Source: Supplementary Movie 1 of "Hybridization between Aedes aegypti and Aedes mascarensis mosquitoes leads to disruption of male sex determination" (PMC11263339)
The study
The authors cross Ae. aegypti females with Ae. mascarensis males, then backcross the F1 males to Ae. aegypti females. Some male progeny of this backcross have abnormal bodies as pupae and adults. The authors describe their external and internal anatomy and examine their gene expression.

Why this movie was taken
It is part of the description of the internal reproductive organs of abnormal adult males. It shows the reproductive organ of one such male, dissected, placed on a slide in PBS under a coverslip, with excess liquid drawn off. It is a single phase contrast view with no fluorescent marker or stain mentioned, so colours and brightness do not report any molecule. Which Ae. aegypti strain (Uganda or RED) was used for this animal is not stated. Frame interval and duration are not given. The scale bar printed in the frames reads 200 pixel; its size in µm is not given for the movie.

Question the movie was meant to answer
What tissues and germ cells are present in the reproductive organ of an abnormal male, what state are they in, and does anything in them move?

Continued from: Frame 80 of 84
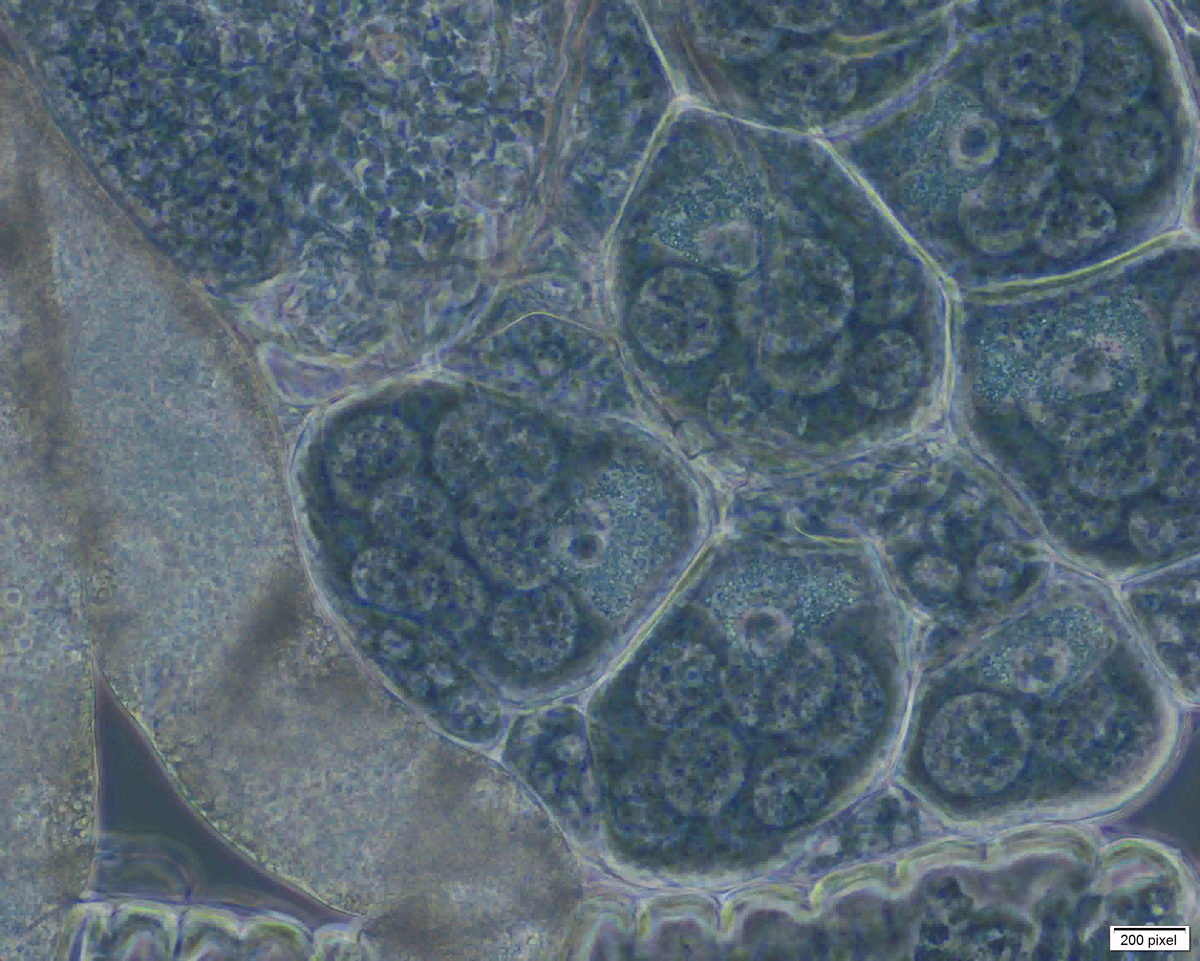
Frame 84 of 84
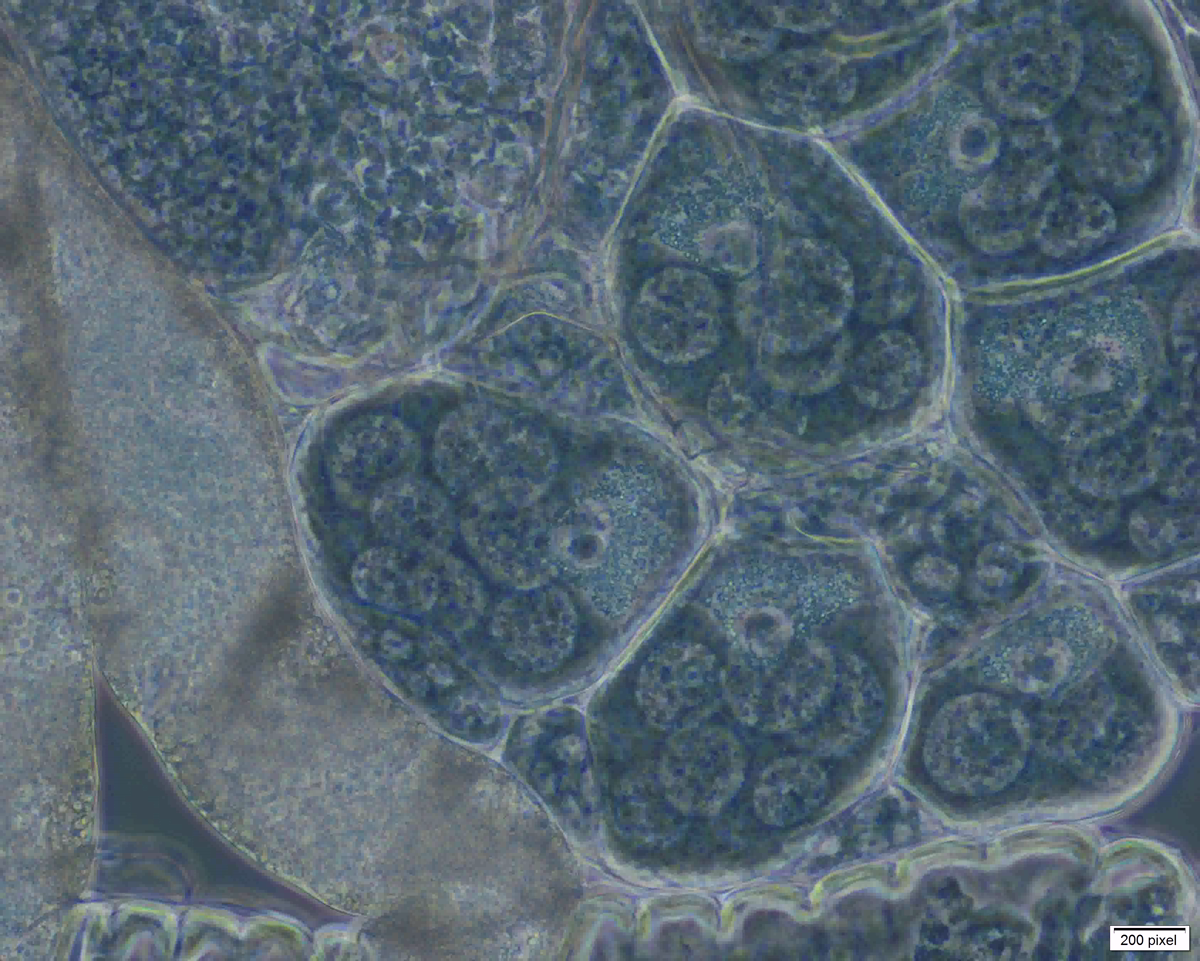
The sperm-like tails make only small further changes in these last frames: the basal coil keeps the rings and bright centre it already had at frame 80, while strands beside it shift slightly. Frames 80 to 82 are nearly identical everywhere, including tissue that had been moving, so this is a limit of the recording and not a pause; small movements show again in frames 83 and 84 in the coil, at the inner edge and over the small follicle. The arch there stays over pale, streaky material, leaving tails or a flexing duct unresolved.

Overall, this male's organ appears to combine early ovarian follicles, probably still previtellogenic, with testis-like tissue that made motile, sperm-like flagella in at least two places, the basal pocket and the inner edge. The coil never dispersed: its fibres moved around a centre that stayed in place from the first frame to the last. The follicles crept by less than one per cent of their length, far too little and too evenly to account for the reshaping, and the gland-like lobes barely shifted. Whether the sperm are haploid or fertile, or the oocytes could mature, cannot be judged here.

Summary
This backcross male's reproductive organ appears to combine two germline programmes. In the ovarian-type follicles, large round bodies, probably polyploid nurse cell nuclei, sit beside one granule-filled oocyte. This is known from normal ovaries to be a provisioning unit, and here it is probably still before bulk yolk uptake. The adjoining testis-like lobe holds packed round cells, probably spermatogenic, with sperm-like tails at two sites: a coil at its base, and fibres among rounded cells against the sheath at its inner edge. Both were moving by frame 10 and kept rearranging to frame 84 without clear decline; the inner edge changed most. The basal coil wound around a bright centre that stayed in place throughout. A loop over a small follicle also reshaped. No tails were seen to leave, as expected if dynein-driven bending is spent against neighbouring tails and walls. Loosely packed round cells shifted, probably pushed passively, while the densest ones largely held. The follicles only crept slowly, by under one per cent of their length. The abrupt steps every tenth frame (such as 39–40) are video refreshes that also affect still tissue, so beat rate and speed cannot be read, and no frame interval is given.

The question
The movie answers the question partly. Motility is the clearest result: between frames 1 and 10, and again between 30 and 40, the coil and inner edge reshape strongly while adjacent follicles keep their form. Drift is excluded, and live sperm are the best explanation; the authors' caption also names motile sperm, a spermatheca and mature ovarioles. Muscle twitching or a flexing duct remains possible for the loop. Tissue identity is strong for ovarian follicles and plausible for testis. It is uncertain for the granular lobes: they resemble accessory gland, but the supplement describes degenerated or absent glands in abnormal males. No dark spermathecal capsule can be recognised, and the scalloped tissue stays unidentified. "Mature" probably means grown, resting follicles, since normal females form mature previtellogenic follicles before any blood meal (PMC8099868). Oocytes and nurse cells look intact, but stillness does not prove viability. Meiosis, ploidy, fertility and a sperm outlet are not shown.

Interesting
First, follicles and the testis-like lobe lie side by side, with no obvious mixed follicle or cyst in this focal plane. Germ cells may follow the sex of their local somatic neighbours, or the organ may be a mosaic. Confidence is moderate for the separation and low for the cause. Map doublesex isoforms by in situ hybridisation and genotype each tissue for Nix.

Second, the large follicles seem to be at a similar stage, resembling the resting follicles of unfed Aedes females. A male body may support early oocyte growth but lack the signals that follow a blood meal. Confidence is moderate on stage, low on cause. Stain for DNA, lipid and yolk protein, then inject 20-hydroxyecdysone.

Third, tails are active both in the basal coil and deep along the inner edge (frames 1–10, 30–40). In a normal testis sperm collect at the base, in the goblet of the deferent duct (PMC12217529), so the coil may be sperm in a goblet, and the inner site may be unreleased bundles or sperm displaced by dissection. Confidence is high for two sites of movement, low for what they are. Stain tails and sheath, trace the outlet in serial sections, and image the two sites at high speed without compression.

